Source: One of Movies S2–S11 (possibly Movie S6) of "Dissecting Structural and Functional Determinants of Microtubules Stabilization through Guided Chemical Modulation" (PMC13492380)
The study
The authors make paclitaxel derivatives changed at position C7 and test how microtubule-stabilizing drugs affect microtubule structure, motor-driven transport and Tau binding.

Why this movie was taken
It belongs to the live tracking of peptide probes in undifferentiated human SH-SY5Y neuroblastoma cells. Red is probably the Cy5 peptide: either Cy5-DBP, which binds dynein light chain LC8, or Cy5-KBP, which binds kinesin-1 light chain KLC1. Which probe is shown, and whether the cells received DMSO, paclitaxel, FTX2, 1a or 1b, is not certain. The grey layer appears to be transmitted light. Cells were given probe for 15 min, then imaged without free probe by confocal microscopy as two-layer z-stacks, every 1.793 s for 3 min. The printed clock runs from 00:00 to 02:59. Scale bar 10 µm.

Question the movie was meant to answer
How do the labelled particles move inside the cells under this treatment?

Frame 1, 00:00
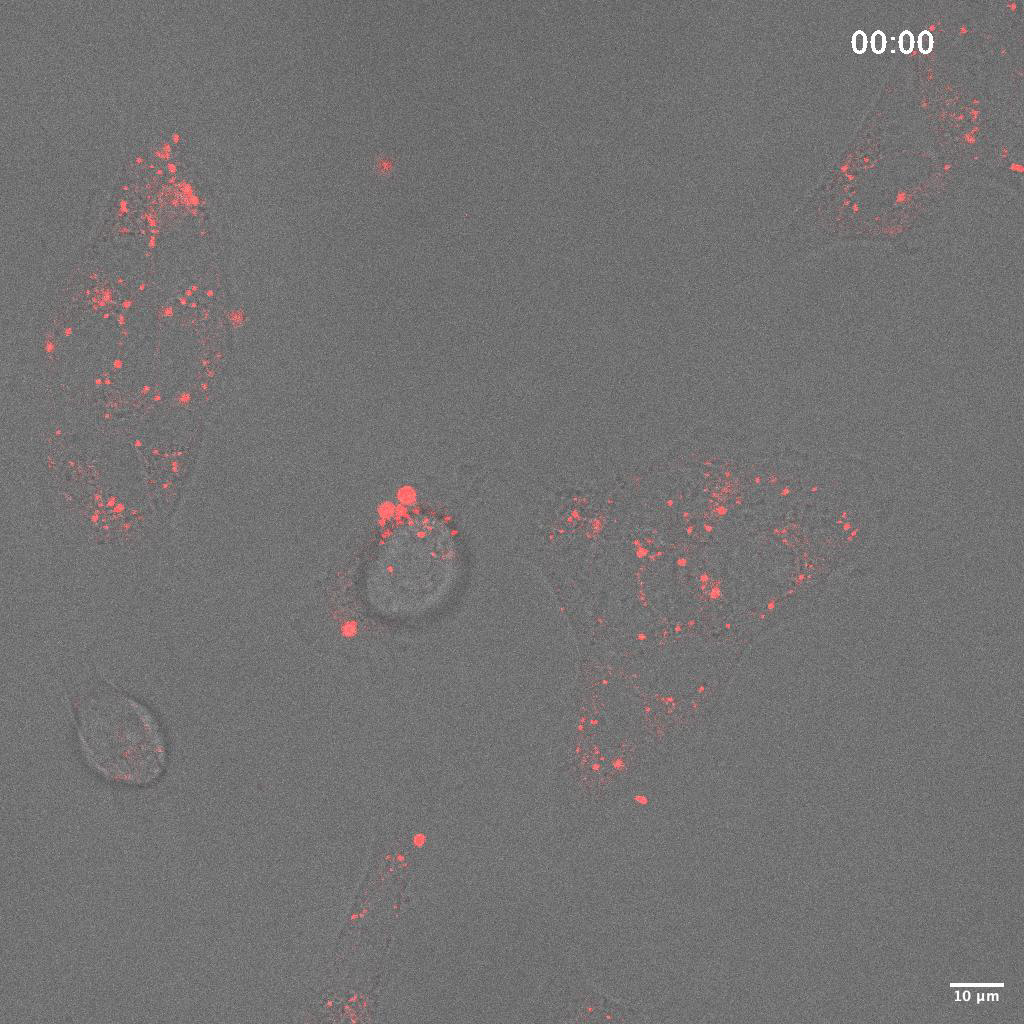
These undifferentiated neuroblastoma cells have packed the peptide probe into many separate cytoplasmic particles, and the movie asks how microtubules and motors move them. Normally, dynein carries cargo toward microtubule minus ends, often gathered near the centrosome, while kinesin-1 carries it toward plus ends, mostly at the periphery. Opposing motors often share one cargo, so particles pause, reverse and run. Taxane-site drugs bind β-tubulin and stabilize microtubules; in other cells they also bundle and rearrange them, which could change the tracks or how motors step along them. Whether these cells received such a drug, and whether the Cy5 peptide targets dynein or kinesin light chains, is uncertain.

In the flat, spread cells, puncta surround large signal-free ovals, probably nuclei, line the narrow cytoplasm between them, and cluster toward the cell ends. This punctate rather than diffuse signal fits probe on vesicles, but peptide trapped in endosomes after uptake would look similar, so puncta alone do not prove motor binding. Two rounded cells differ: one bears large, bright bodies at its edge, perhaps surface aggregates or blebs, and the other holds little probe. They may be dividing, poorly attached or dying. Direction and speed cannot be judged yet.

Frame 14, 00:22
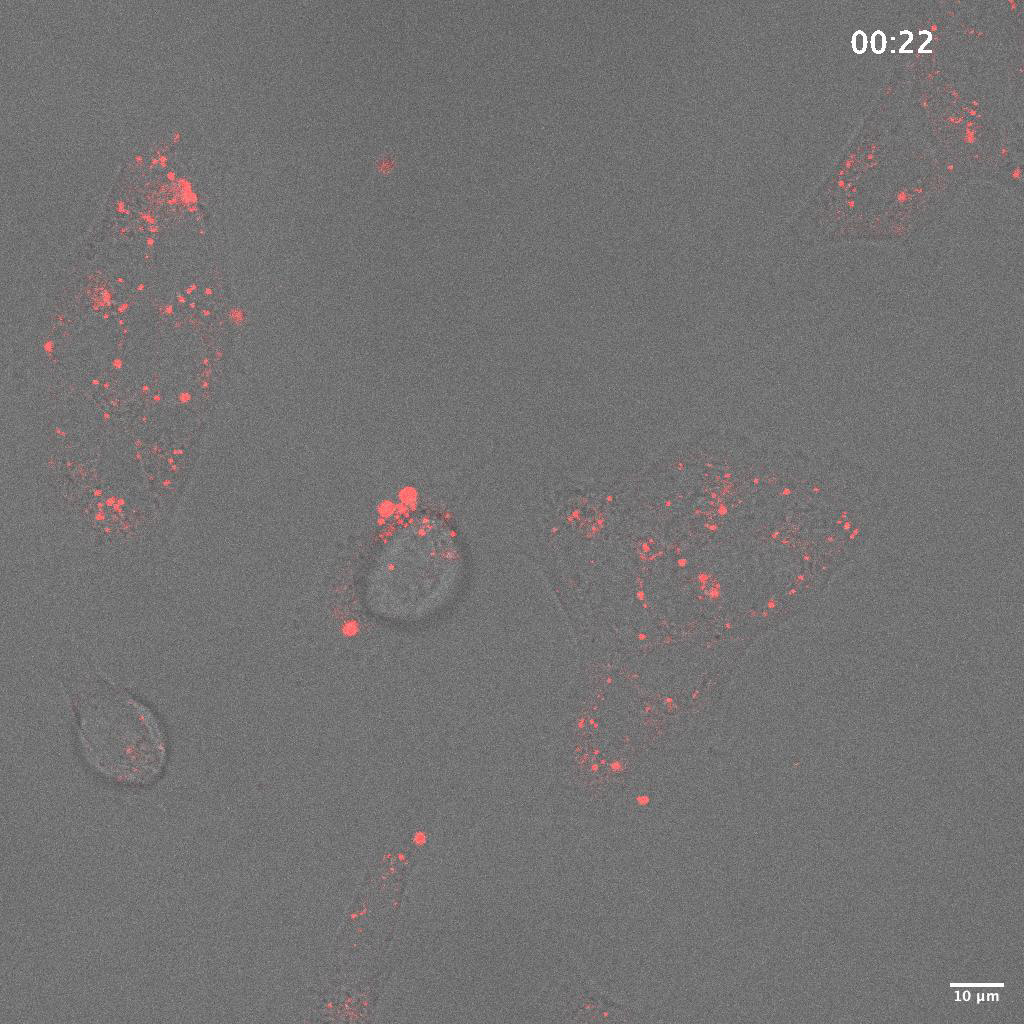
Over these 22 seconds the cells hold most of their probe particles nearly in place, with one clear short run. In the elongated group of cells, the larger particles around the nuclei end within about 0.2 µm of where they began. A blurred spot outside the cells stays put too, so stage drift hides little.

The run is at the narrow tip. One bright particle sits still until about 00:16, then steps about 1.5 µm toward the cell body in some seven seconds, reaching the edge of the dense cluster beside it. It keeps its brightness and can be followed in every frame, so this is one moving particle. The average, about 0.2 µm/s, is slow for an unloaded motor but fits a motor working against drag or an opposing motor. Travel toward the cell body would suit dynein, but microtubule polarity is unknown. The cluster also looks somewhat denser, which a focus change could explain.

Single motors elsewhere move at roughly 0.5–1 µm/s, so the stillness of the other particles suggests pausing, opposing motors or tethering, perhaps in endosomes. Without an untreated comparison, it cannot be credited to a drug. The rounded cell keeps its bright edge bodies.

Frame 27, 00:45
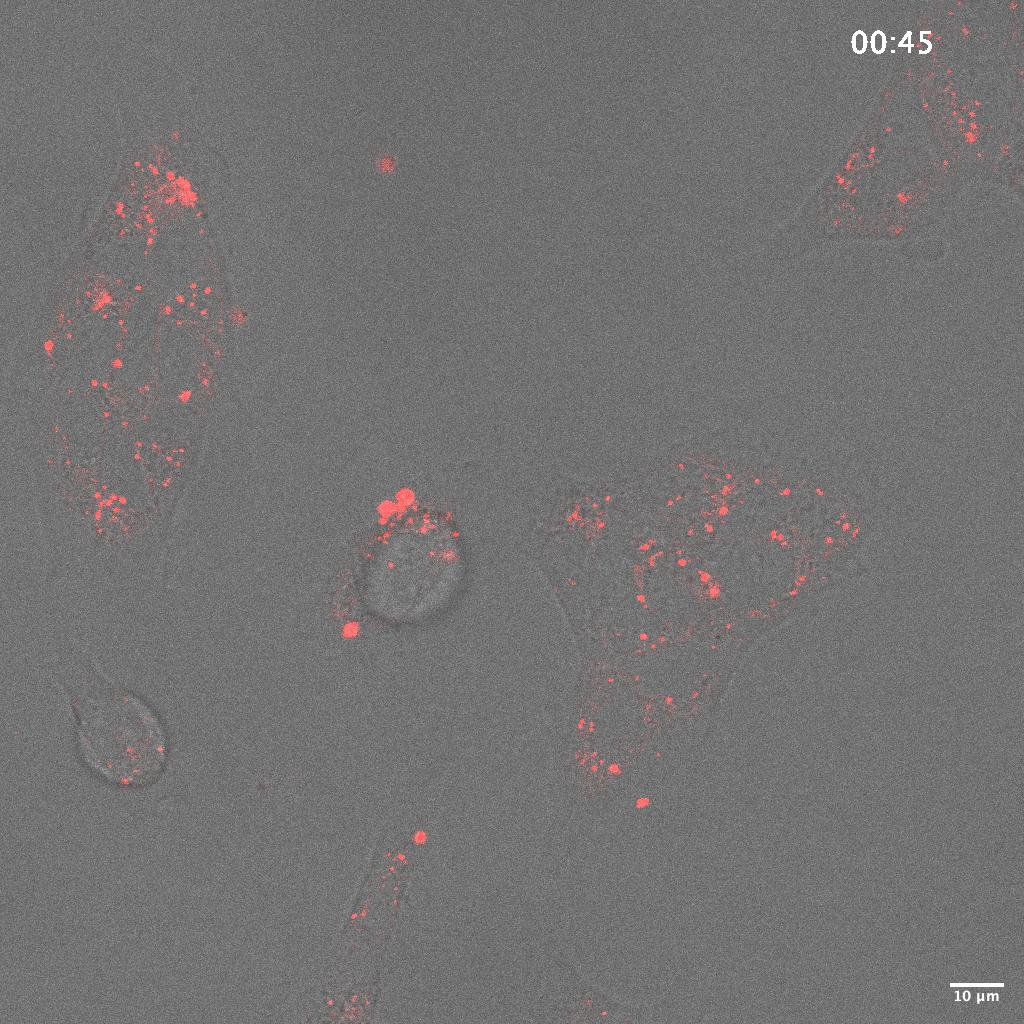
The cells still hold their larger particles in place while some smaller ones rearrange. Large puncta around the nuclei of the elongated group end within about 0.5 µm of where they were, whereas one steady motor run at 0.5 µm/s would cover over 10 µm in 23 seconds. These particles are probably tethered, held by opposing motors or trapped in crowded cytoplasm. Large, endosome-like compartments would fit, but brightness alone does not identify them.

At the narrow tip, a few small particles again end roughly 1–2 µm nearer the cell body. The outermost particle and the dense cluster barely move, which argues against retraction of the whole tip. Short minus-end-directed runs are possible, as is local jostling. The cluster has not clearly grown, so sustained delivery into it has little support.

In the cytoplasm between the nuclei, some small puncta vanish, but they may have left the shallow imaged volume. No long run can be followed.

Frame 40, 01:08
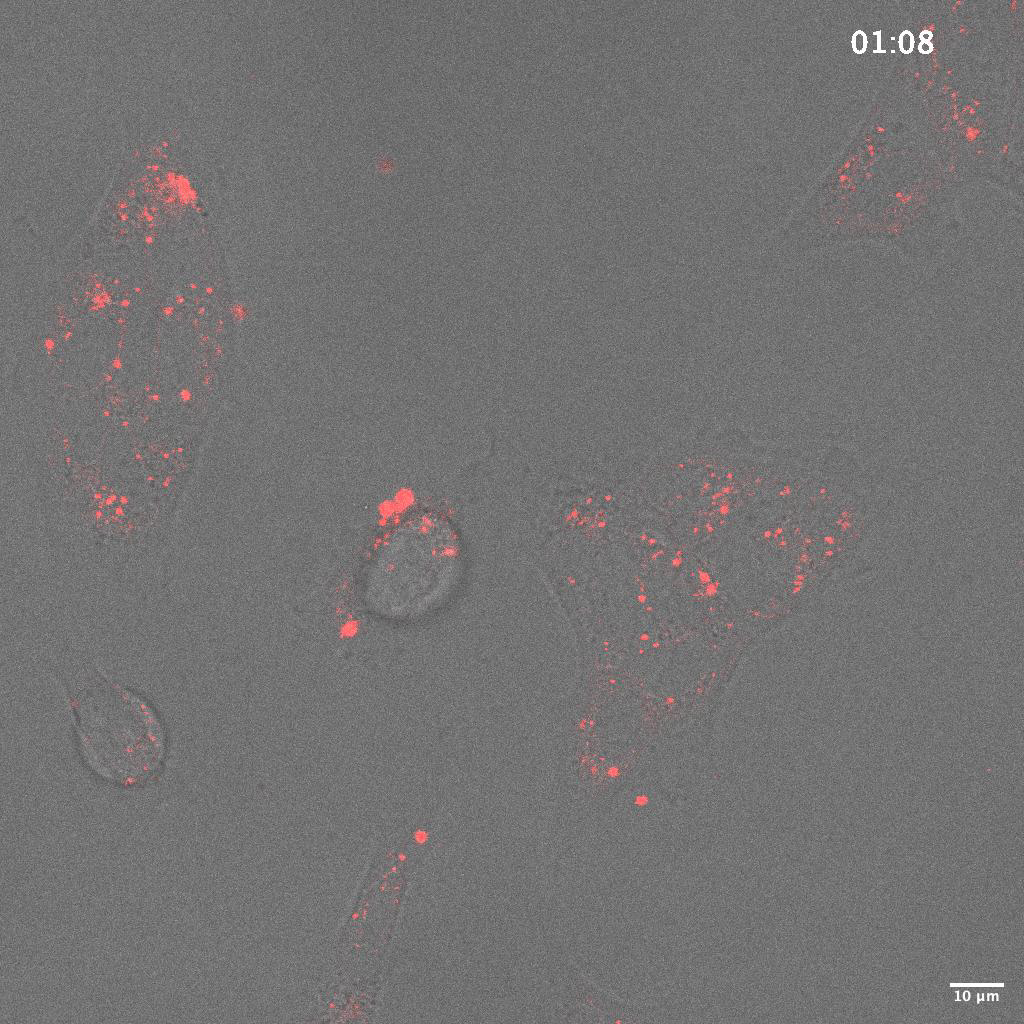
The cells keep most large probe particles parked while smaller ones reshuffle, and the inward shift at the narrow tip does not continue. Two small particles that can be followed there creep about 0.6 and 1.5 µm farther out, and the bright core of the dense cluster also shifts about 0.5–1 µm tipward. The earlier suggestion of sustained minus-end-directed runs is therefore weaker: a slow shared drift of the tip's contents, with back-and-forth movement on top from opposing motors, brief microtubule attachments or jostling, fits better. At about 0.02–0.04 µm/s the cluster's drift is far too slow to be an ordinary motor run.

Near the nuclei, a pair of small puncta disappears and others appear a few micrometres away, which could be short transport or passage through the imaged volume. The bright particles beside the nuclei stay within about 0.5 µm. After more than a minute of this, lasting tethering or confinement seems likelier than a brief pause between runs. That stillness cannot distinguish a drug effect from ordinary endosome behaviour.

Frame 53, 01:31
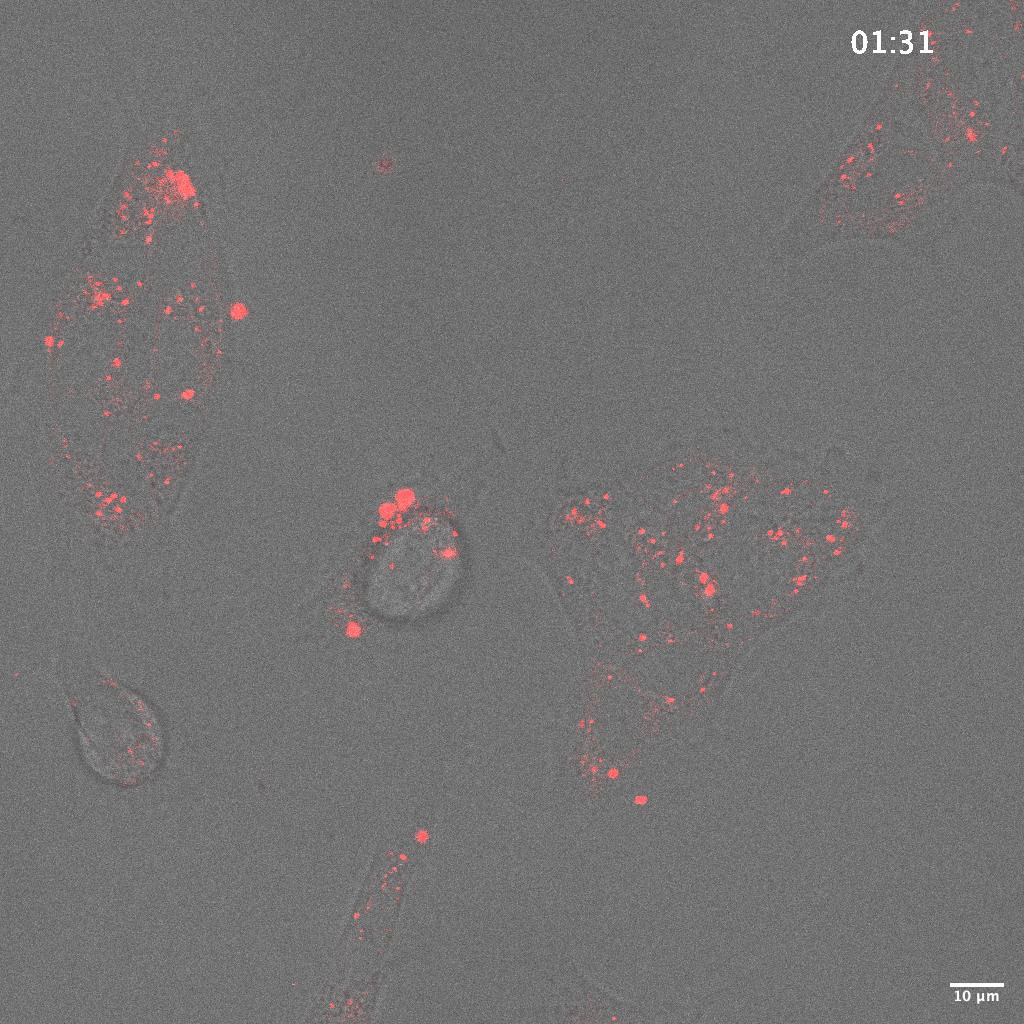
The cells still keep most large particles parked, but one small particle now makes a short, traceable move. In the elongated group it leaves a place it has held for a minute and travels about 1.9 µm outward between 01:10 and 01:22, stopping beside the bright particle at the cell's side. Most of the distance is covered within about ten seconds, then it stays, as a motor-driven hop ending in tethering would. The direction is away from the cluster beside the nucleus, but microtubule polarity is unknown.

A body at the opposite outer margin brightens sharply between about 01:05 and 01:12 without moving sideways, then stays bright. The bodies on the rounded cell, the lone process tip and the transmitted-light edges do not sharpen with it, so a change of focus for the whole field is unlikely. The body, or the membrane carrying it, probably moved into the shallow imaged volume; probe delivery or fusion remains possible.

At the narrow tip, the dense cluster lies roughly 0.5–1 µm farther out, while a particle at the tip's base stays still. That continues the slow tipward drift and suggests local shape change or shared movement of crowded vesicles more than individual motor runs.

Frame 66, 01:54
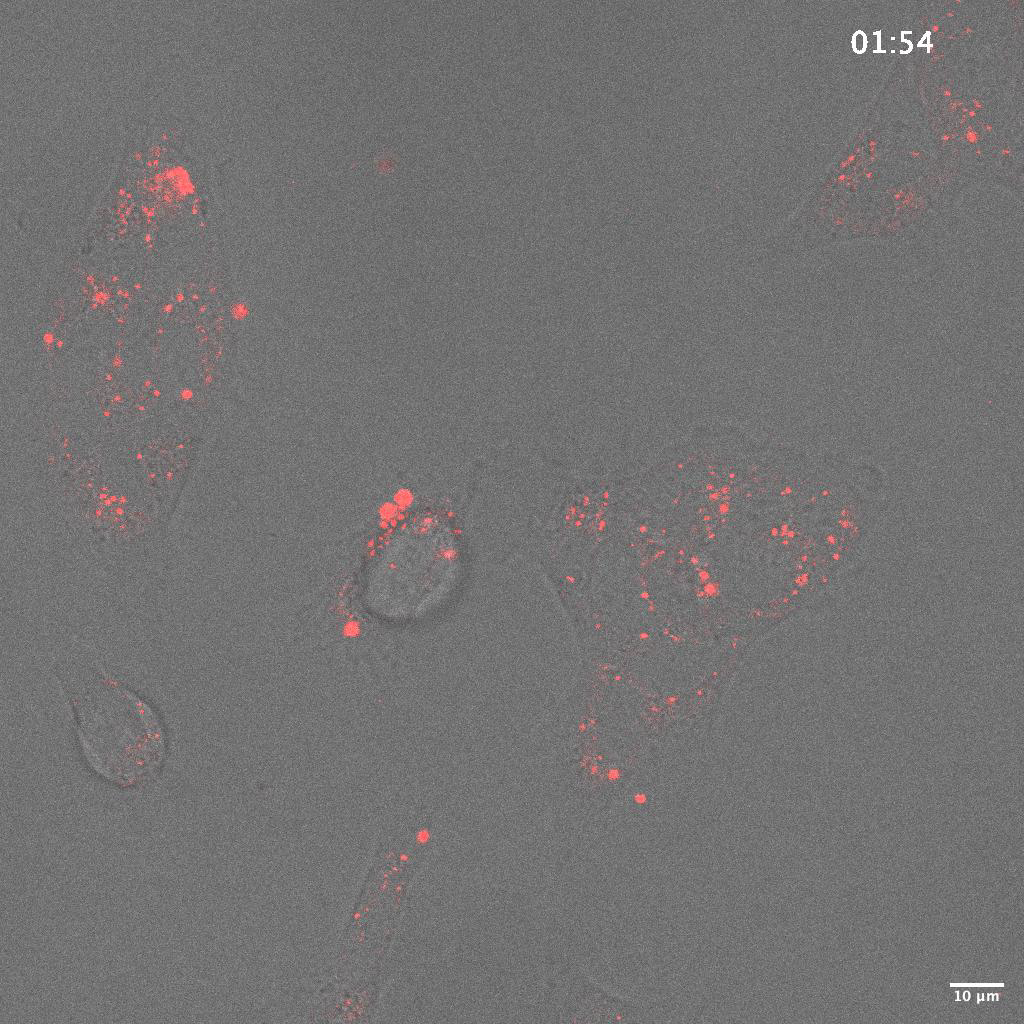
The cells still keep their larger probe particles parked, while the crowded tip of the elongated group keeps shifting. The dense cluster ends about 1 µm farther out without dispersing: its bright core is at least as large and as bright as before, and the particle at the tip's base holds its place. Vesicles moving together within a shared crowd would fit, as would a small local shape change.

In the large, spread group, one bright particle among the nuclei makes a short directed move, about 2.3 µm in nine seconds between 01:35 and 01:44, then stops closer to a pair of larger particles that stay still. At about 0.26 µm/s, with a pause before and after, this resembles a brief motor run rather than drift of the whole cell.

In the elongated group, the large particle beside the nucleus stays within about 0.2 µm, and the row along the lone process is nearly unchanged. That process offers a narrow path where directed runs should be easy to see, so stillness there strengthens the case for tethering or confinement. It does not show whether a drug, peptide binding or ordinary endosome behaviour is responsible.

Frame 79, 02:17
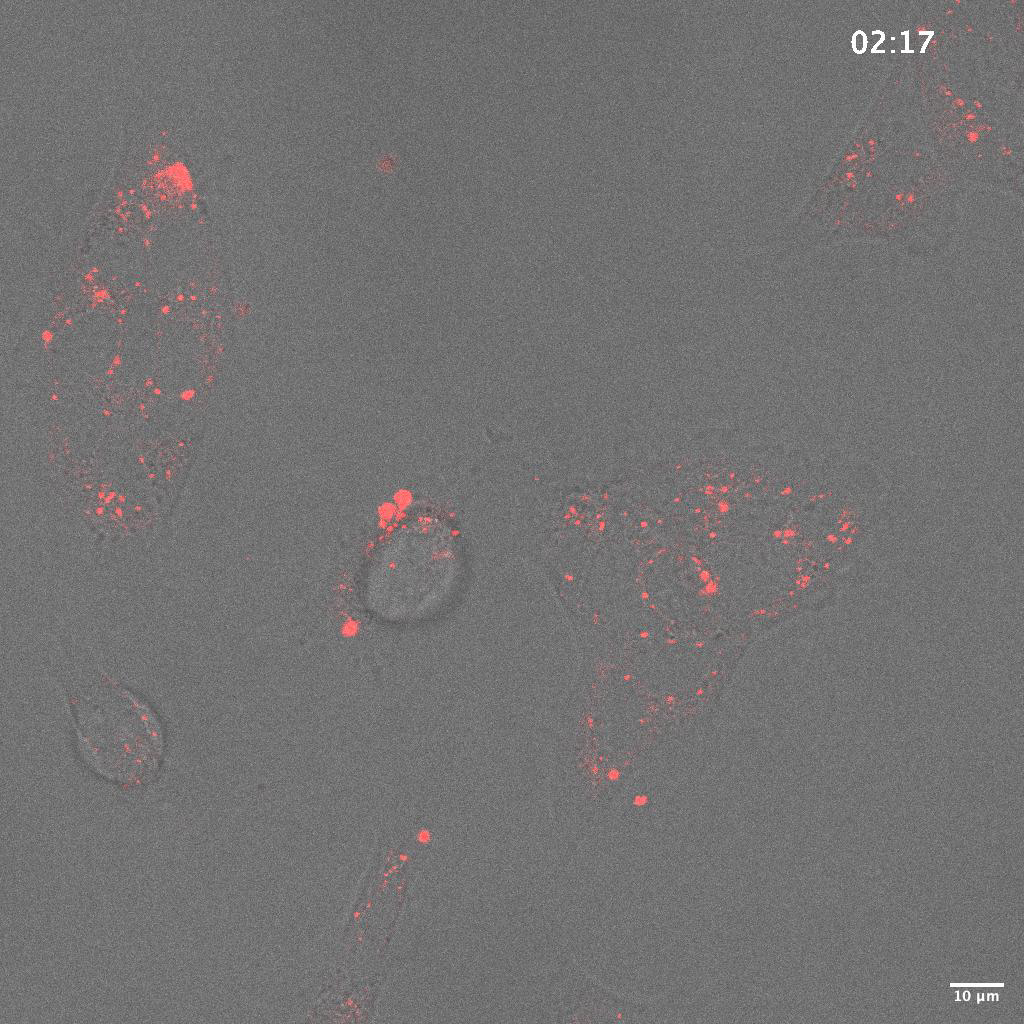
The cells now show their clearest directed run, while most large particles stay parked. The small particle beside the bright one at the side of the elongated group holds still until about 02:06, then leaves and covers 3.6 µm in seven seconds, about 0.5 µm/s. By 02:17 it lies about 4 µm away, closer to the cluster beside the nucleus, and its bright neighbour has barely moved. It stays visible at similar brightness in every frame, so it is the same particle. The speed fits motor transport after release from a tether. Inward travel would suit dynein, but microtubule polarity is unknown.

In the large, spread group another small particle moves about 3.6 µm toward the pointed end of its cell between 01:57 and 02:12, so runs are not confined to one cell.

The body at the opposite margin of the elongated group fades steadily almost in place while other large bodies stay bright. This argues against general bleaching as the main cause and suggests the body is leaving the shallow imaged volume. The tip cluster shifts another 0.7 µm tipward, compact and slightly larger. A few runs among many parked particles still cannot reveal a drug effect.

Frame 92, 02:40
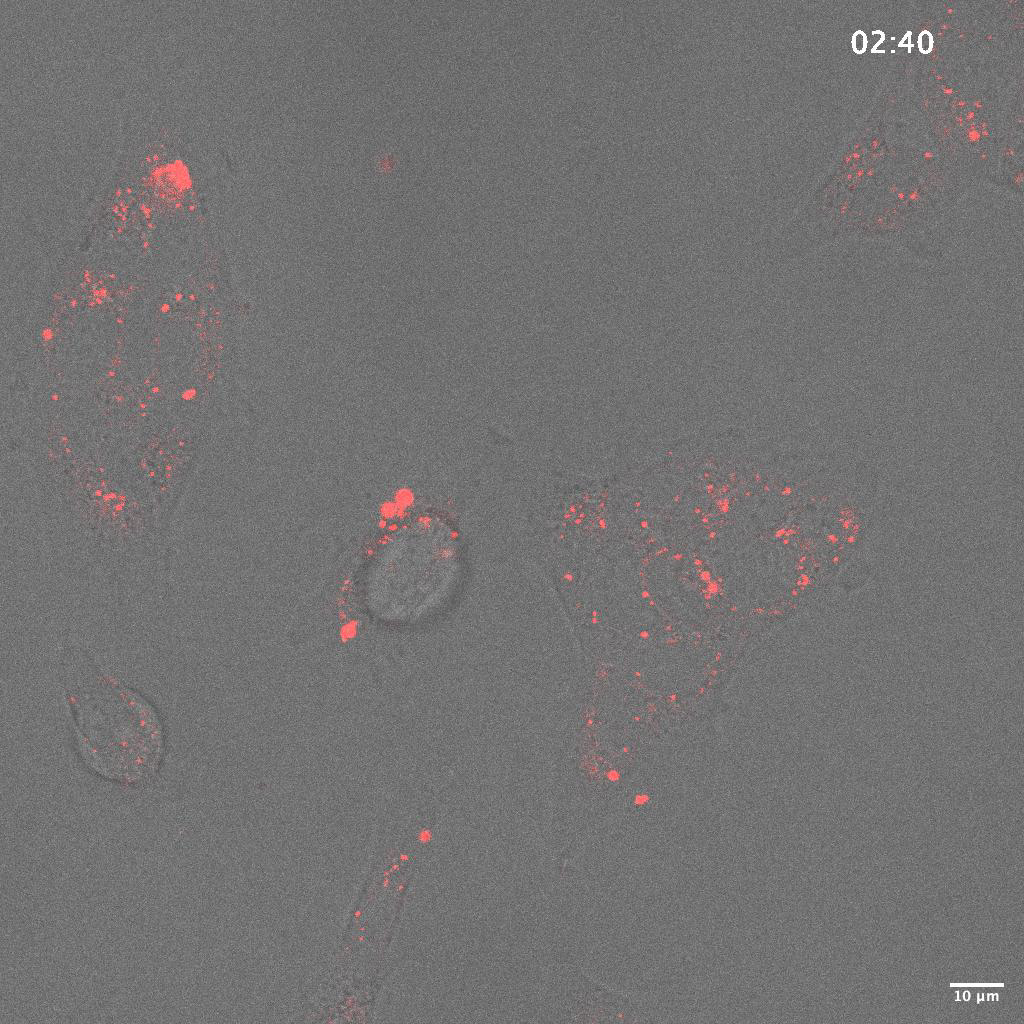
The particle that ran inward pauses, then moves again, while the cells keep their larger particles parked. It holds its new position from about 02:19 to 02:29, then advances about 3 µm by 02:40, at roughly 0.3 µm/s, closer to the cluster beside the nucleus. A pause between two steps in the same direction fits a motor that detaches or stalls and restarts; purified dynein and kinesin-3 on artificial vesicles also give runs broken by pauses [PMC10662051].

The large, spread group shows similar movement. One particle leaves the edge of a bright cluster and travels about 5 µm in 14 seconds, dimming as it goes, and its end point overlaps an earlier faint spot, so its last part is less certain. Another steps about 2 µm toward the pointed end of its cell and stops.

The perinuclear cluster of the elongated group flickers in outline without clearly spreading. The margin body nearly vanishes, probably as it leaves the imaged depth, so losses of small puncta between the nuclei still cannot be read as departures. The tip cluster drifts slightly farther out and is larger and brighter, which fits gathering or a change in depth. The large particle beside the nucleus moves only about 0.3 µm, so most probe-bearing compartments still look tethered or confined.

